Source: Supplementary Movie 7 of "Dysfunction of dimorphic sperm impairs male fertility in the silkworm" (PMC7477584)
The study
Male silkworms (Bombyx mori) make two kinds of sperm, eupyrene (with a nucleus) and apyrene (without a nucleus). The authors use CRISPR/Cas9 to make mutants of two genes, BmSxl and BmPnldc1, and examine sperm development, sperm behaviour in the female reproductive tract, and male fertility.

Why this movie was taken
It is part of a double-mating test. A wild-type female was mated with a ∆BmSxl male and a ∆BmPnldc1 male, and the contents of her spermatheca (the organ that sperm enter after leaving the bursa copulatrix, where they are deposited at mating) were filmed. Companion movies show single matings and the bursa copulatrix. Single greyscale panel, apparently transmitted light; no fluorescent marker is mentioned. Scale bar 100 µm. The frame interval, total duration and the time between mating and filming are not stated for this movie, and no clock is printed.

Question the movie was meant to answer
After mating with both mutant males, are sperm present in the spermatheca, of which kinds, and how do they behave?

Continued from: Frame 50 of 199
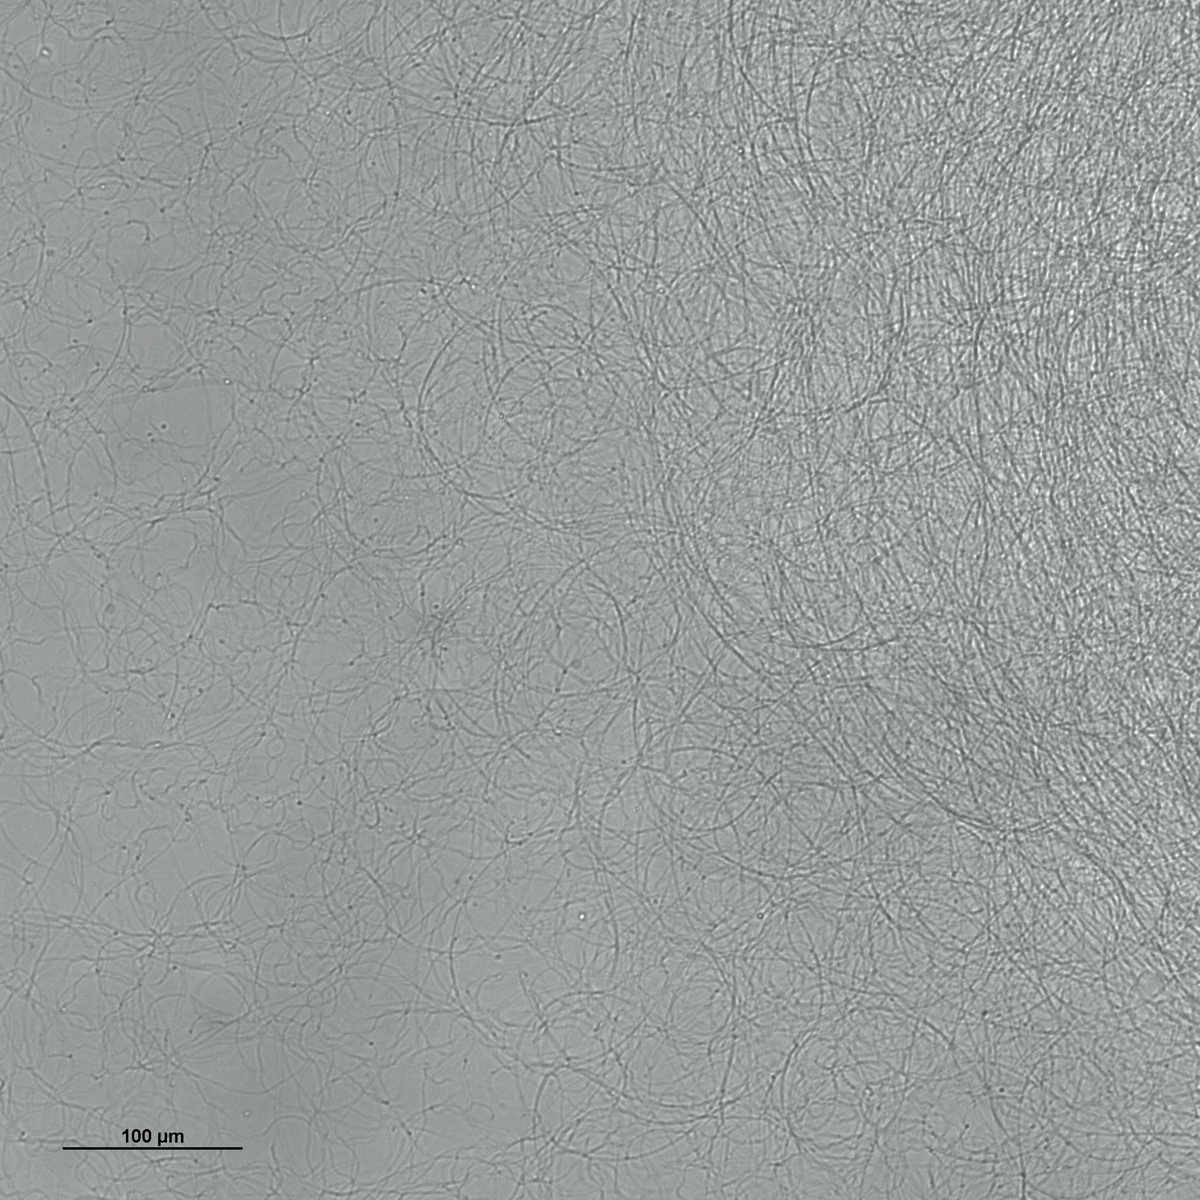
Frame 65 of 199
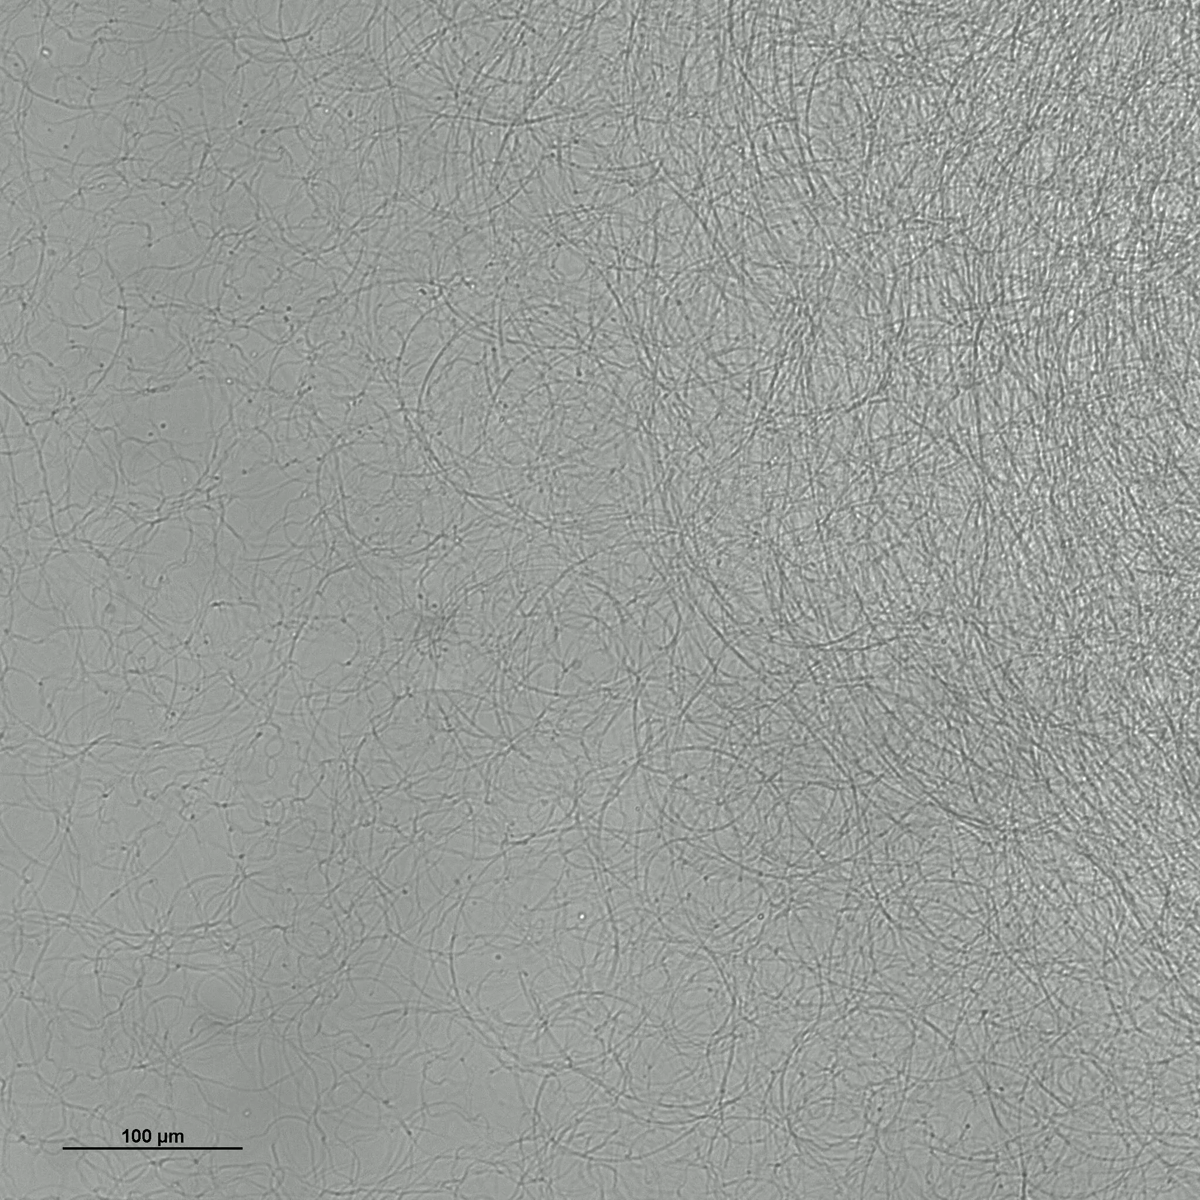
The sperm stay active and confined, with no visible change in the population's state. Loose flagella again trade curves and crossings, and the threads around the tuft rearrange while its centre holds. Smaller star-like convergences farther out in the loose region also keep their places, so local attachment is probably not peculiar to the tuft, though debris or chance crossings could still mark some of these points.

Several broad loops, roughly 100 µm across, persist as well. Similar loops form in the companion wild-type spermatheca but are not obvious after the ∆BmPnldc1 mating alone, so they may be made by long eupyrene cells curving along the coverslip. Sperm crowded in a different way could look alike, and no cell can be tracked around a loop. The mat border flexes locally without advancing into the sparse region. Sperm type remains unproven.

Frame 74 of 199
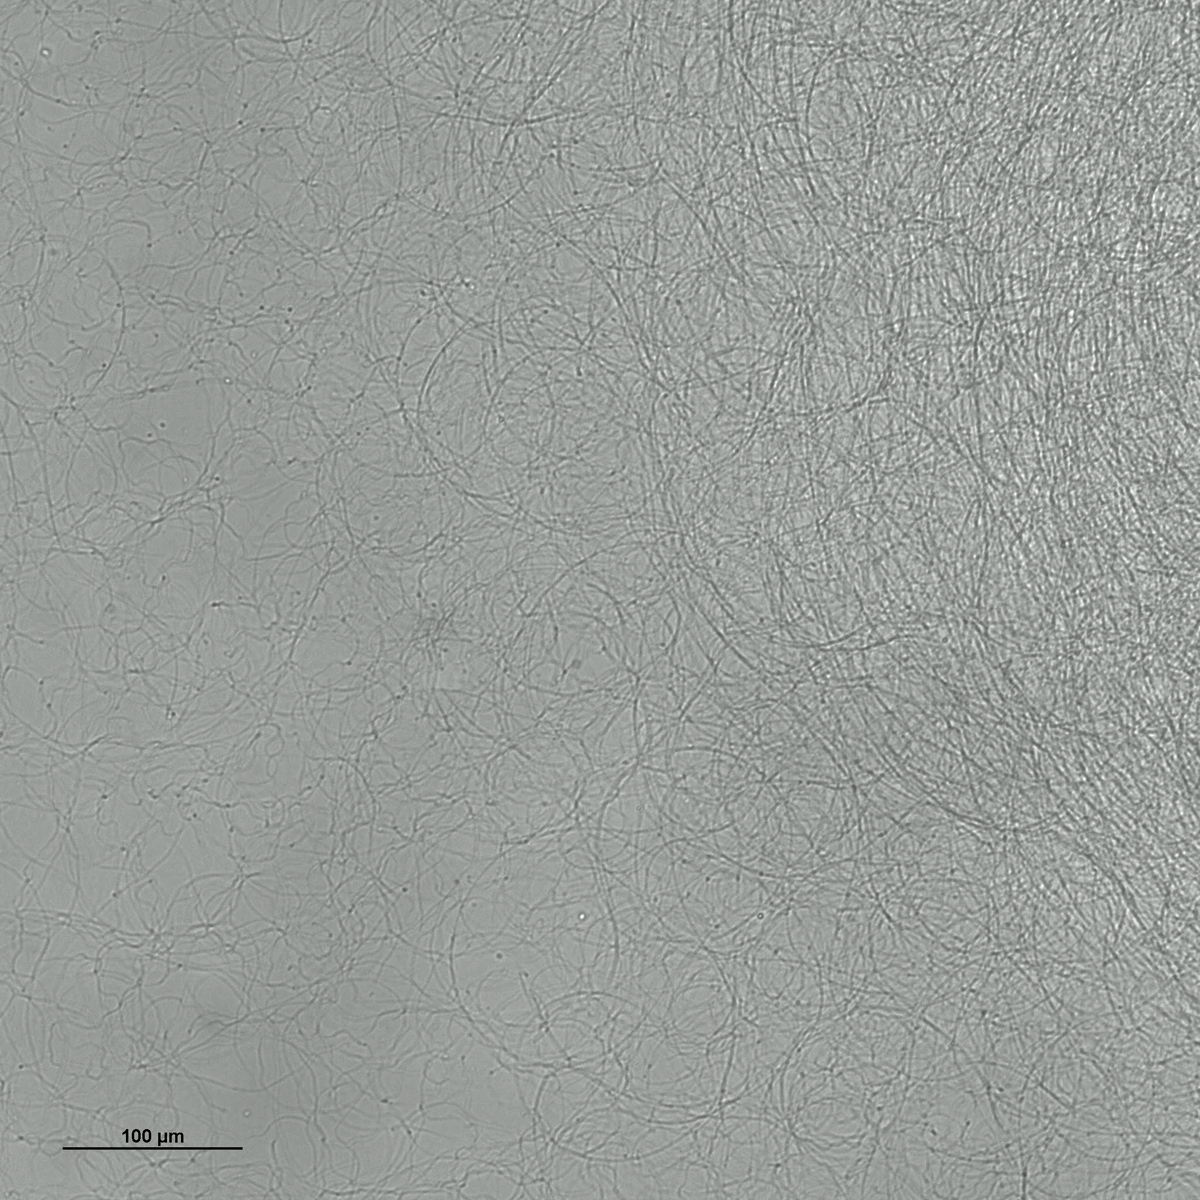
The sperm show no visible change of state as a population, but one cell in the loose region can be followed as it moves. A fine flagellum with a dark dot at its free end stood still in an open gap; its tip has now lifted and begun to hook over, while a thread beside it barely changes. Such a lone move is what active bending or sliding would give, and drift would not, though a neighbour could be pushing it. Along the lower border of the mat, fine flagella change their crossings in small steps while the thick arcs and a round particle nearby keep their places. Each cell is therefore probably driving its own axoneme, with entanglement limiting how far it moves.

This motility does not by itself show that the two ejaculates complemented each other. If, as related work suggests, the ∆BmPnldc1 male supplies working apyrene sperm, those could reach the spermatheca and move there unaided. The telling result would be eupyrene sperm from the ∆BmSxl male among them. The long smooth arcs make that plausible, but unstained flagella cannot prove it.

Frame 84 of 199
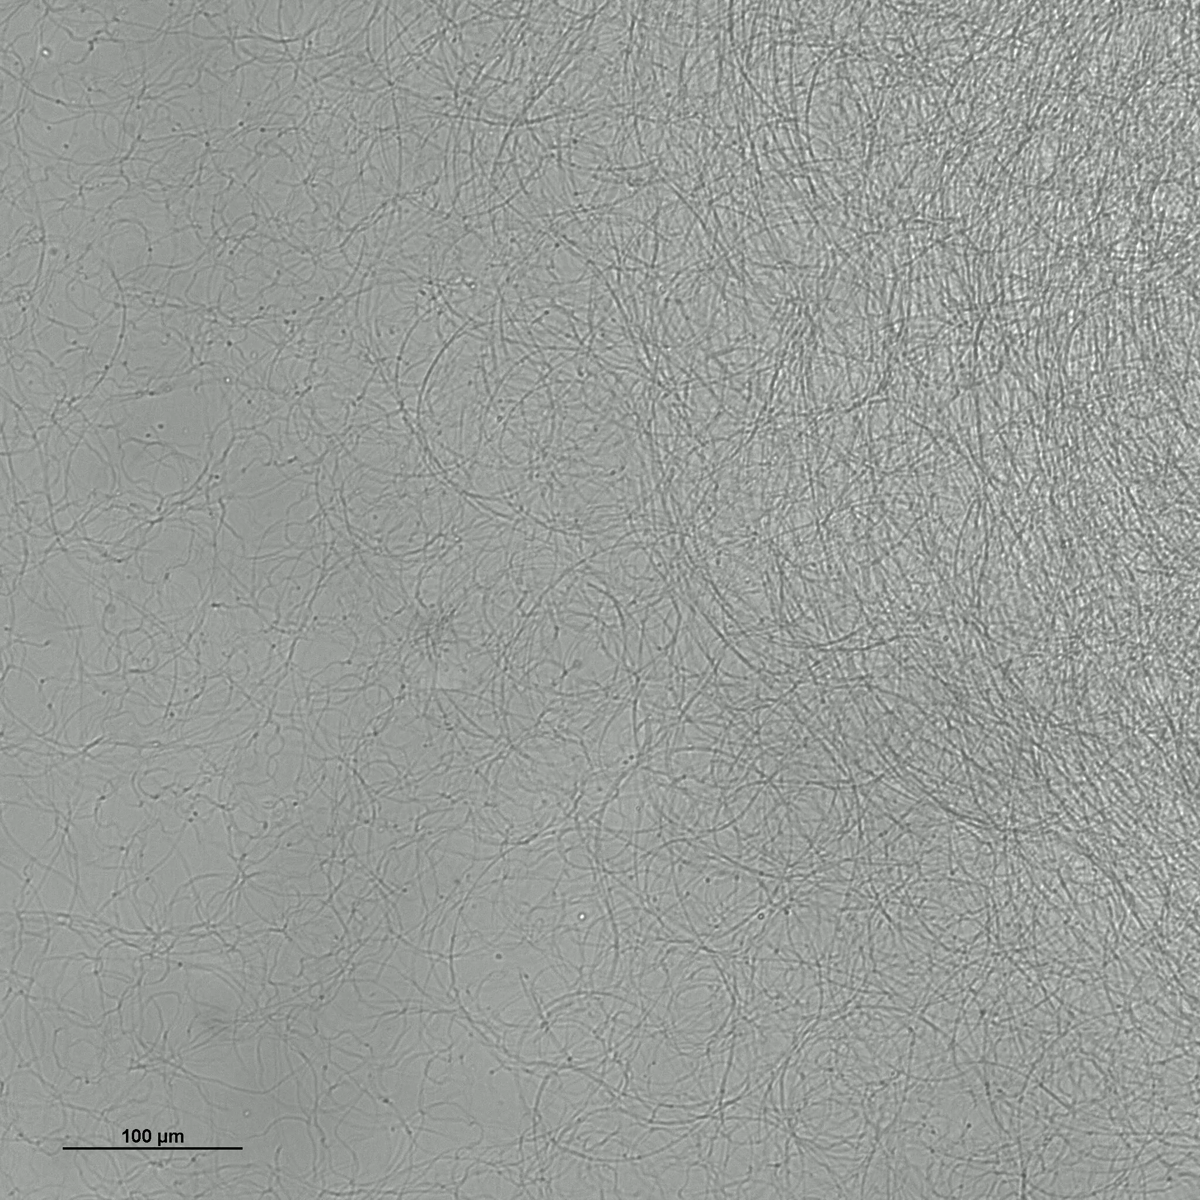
The population shows no change of state: loose flagella again exchange curves and crossings, while the mat, its bordering arcs, the broad loops and the fixed tuft keep their places. The free flagellum in the open gap has gone further. Its tip has hooked over and extended sideways by several micrometres toward a neighbouring thread, so a single cell can clearly advance where it has room. Its hinder part stays near its earlier path, which fits sliding along its own curve, driven by the axoneme, better than being swept aside. Most other cells lack such room, so crowding and local attachment probably account for the lack of collective progress.

The small dark dots are of more than one kind. Some particles among the loose sperm barely move and are probably debris or material stuck to the glass, whereas others sit at the free ends of flagella or move with them and belong to the cells. Neither kind can be read as a nucleus, since dot-ended threads also occur in the companion ∆BmPnldc1 mating, so the dots do not reveal whether eupyrene sperm are present.

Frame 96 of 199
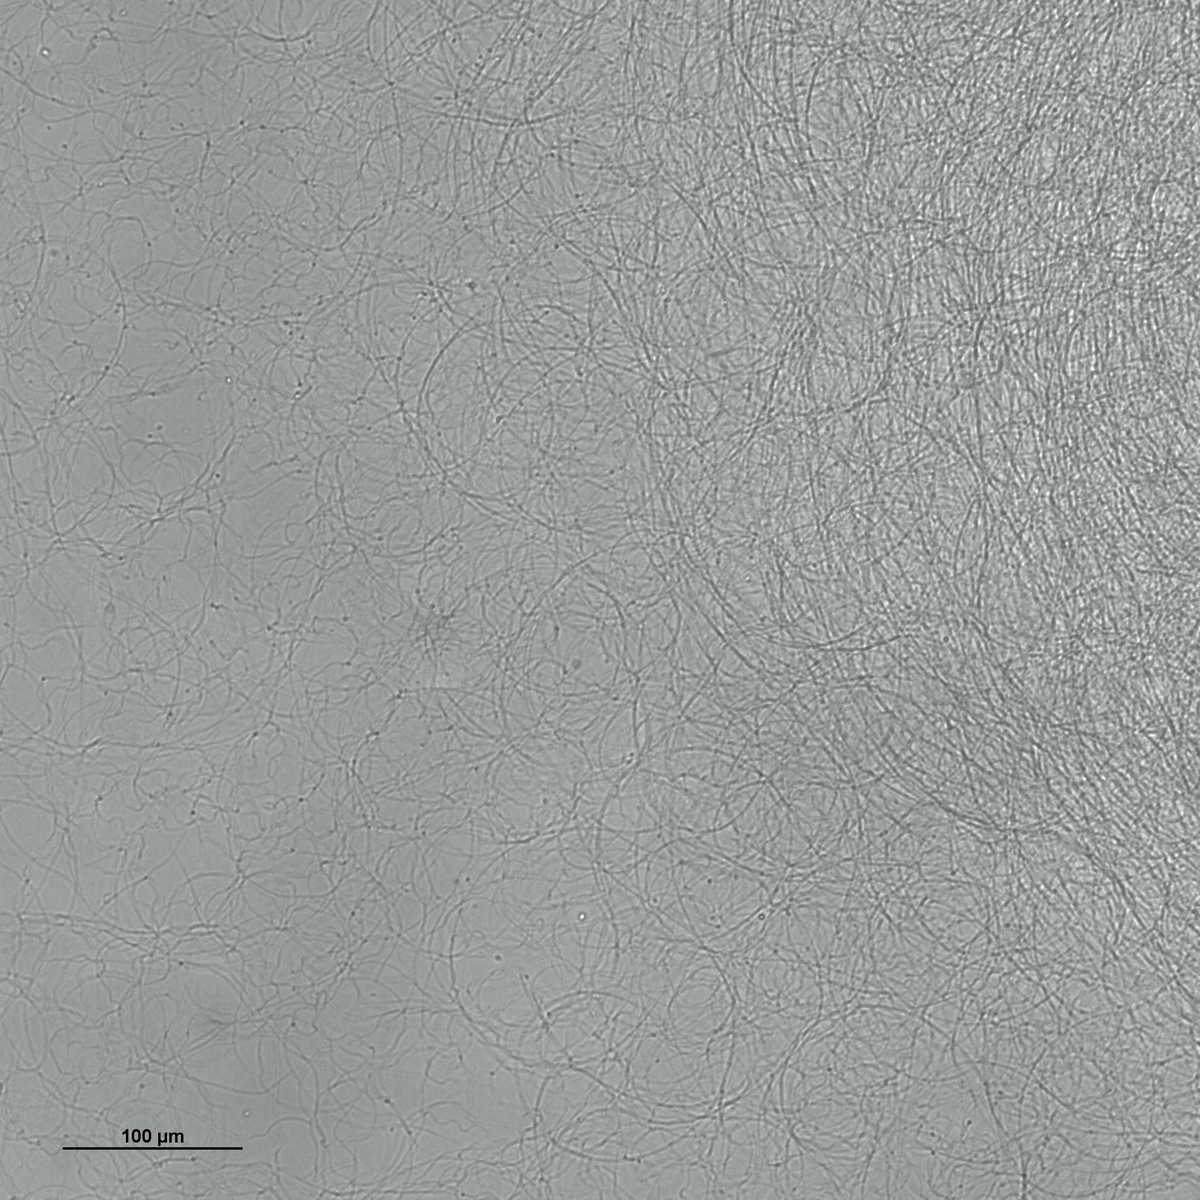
The sperm keep bending within the same confined network. In the open gap the advancing flagellum has reached a neighbouring thread, where its tip meets a dark dot and now seems to rest; overall the tip has moved about 12 µm. New contacts are therefore made by cells growing out of their old curves into free space, though whether the two stick or only touch cannot be seen.

Close beside it, the larger ring of the small figure-eight has begun to open, so a coil that had lasted since early in the movie is slowly unwinding. The change is far slower than the re-crossing of other loose threads, which suggests that flagella differ in activity or in how firmly they are held.

The star-like meeting points, including one just below the mat border, keep their centres and about as many rays as before, as does the tuft. Fine flagella along the mat's lower border still shift in small steps around persistent arcs. Continued flexing implies that axonemes are still powered, but movement alone does not distinguish apyrene from eupyrene sperm.

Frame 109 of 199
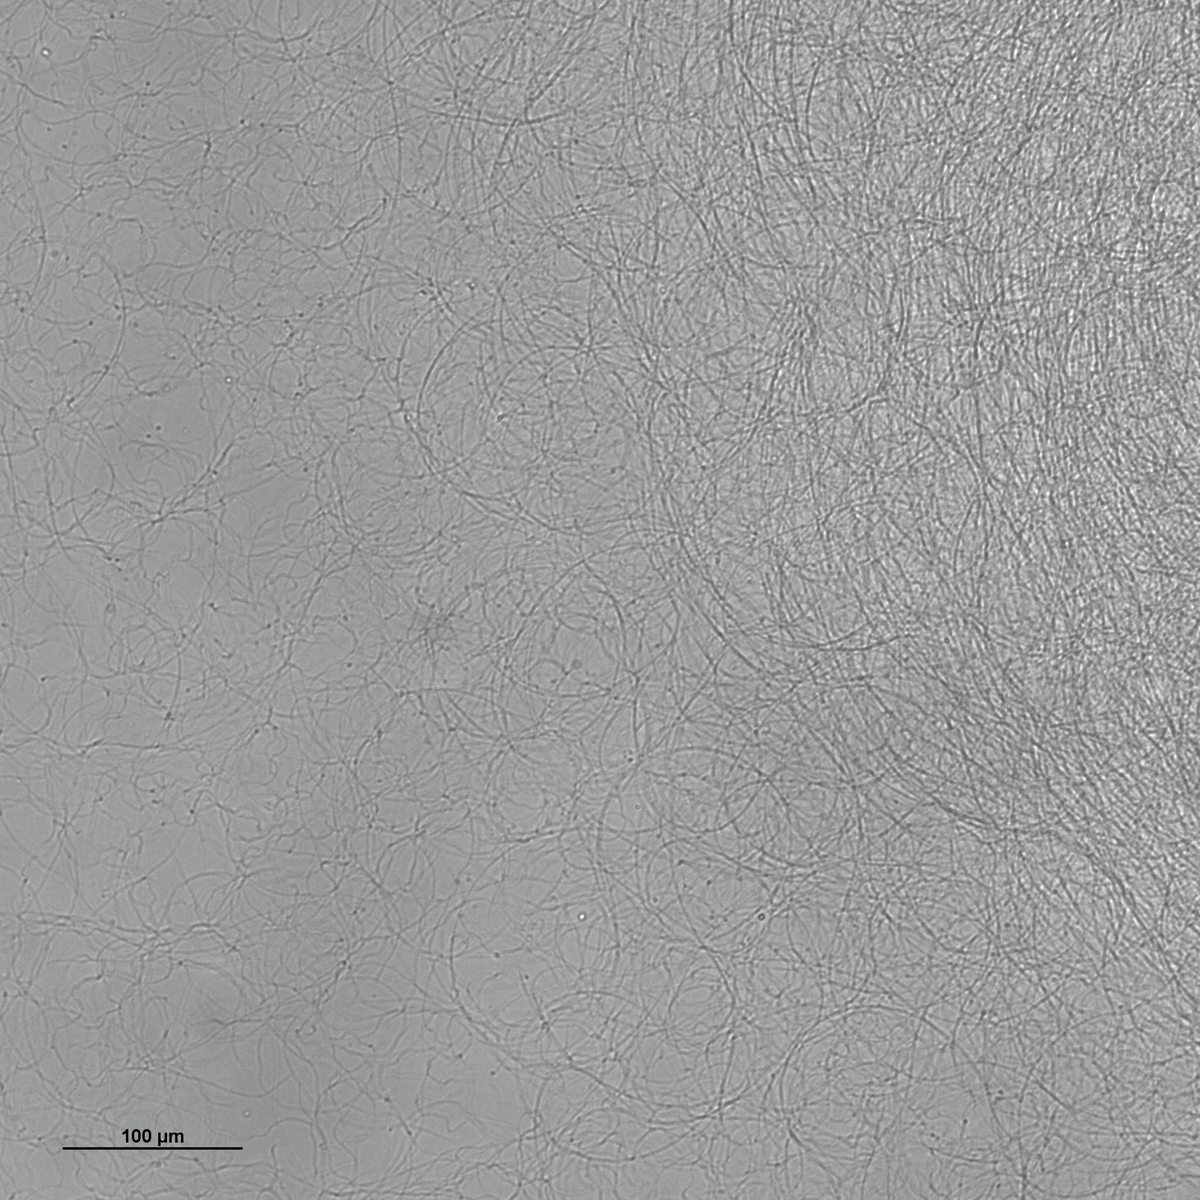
The sperm are still flexing within a network that holds its overall form. The small figure-eight in the loose region has opened further: its larger ring is now an open hook, while the smaller one stays closed. Nothing nearby has been cleared away, so this is probably slow unbending of the thread, or two threads sliding apart, rather than release by a neighbour.

The stars inside and beside the broad loop next to the mat, the one below the mat border and the denser tuft all keep their centres while individual rays shift. Meeting points that outlast so many bends are unlikely to be chance crossings alone; loose adhesion, or flagella hooked around one another, would explain them better. The broad arcs below the mat border keep their course, and the turnover lies in the fine threads between them.

The mat neither advances nor loosens, and activity shows no obvious decline. Sperm type and paternity remain unresolved.

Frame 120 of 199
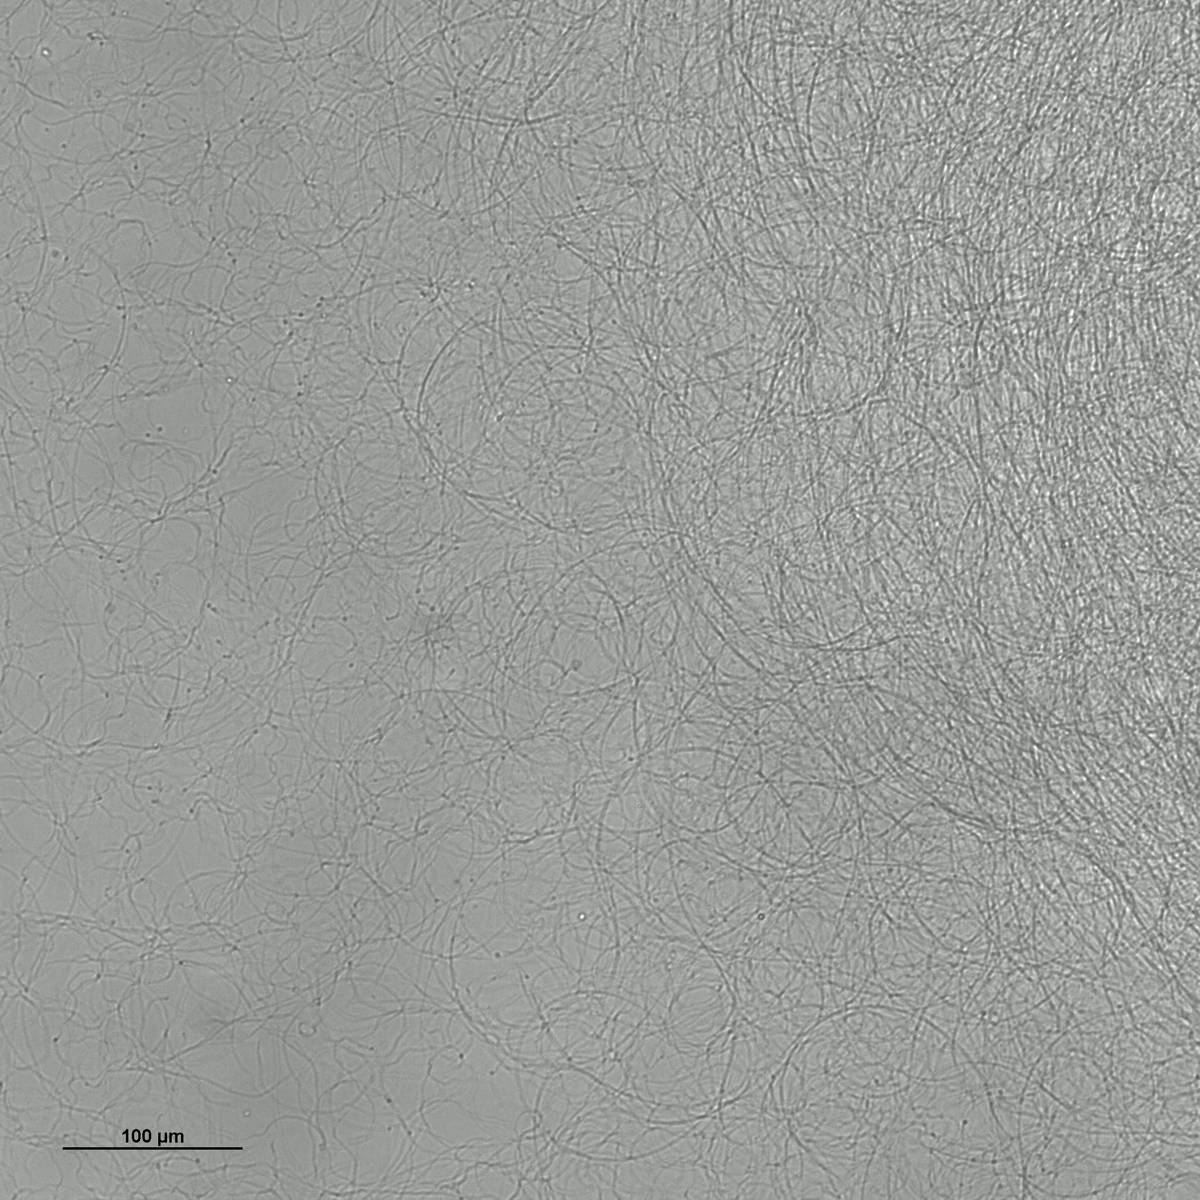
The sperm show little change: they remain active and confined, and their shared curves prove durable. The broad arcs below the mat border and the larger loops keep their outlines while fine flagella re-cross among them. The arcs are made of long, smooth threads, so their endurance may come from several flagella lying together or from the stiffness of longer cells; a steady outline could also hide cells sliding along it.

The star inside the loop beside the mat and the denser tuft also hold, which keeps some local adhesion likely. The half-opened figure-eight in the loose region changes only slightly.

Fine flagella along the mat's lower border keep shifting in small steps, without spreading outward or stopping, so the axonemes are probably still powered. Sperm type remains unresolved.

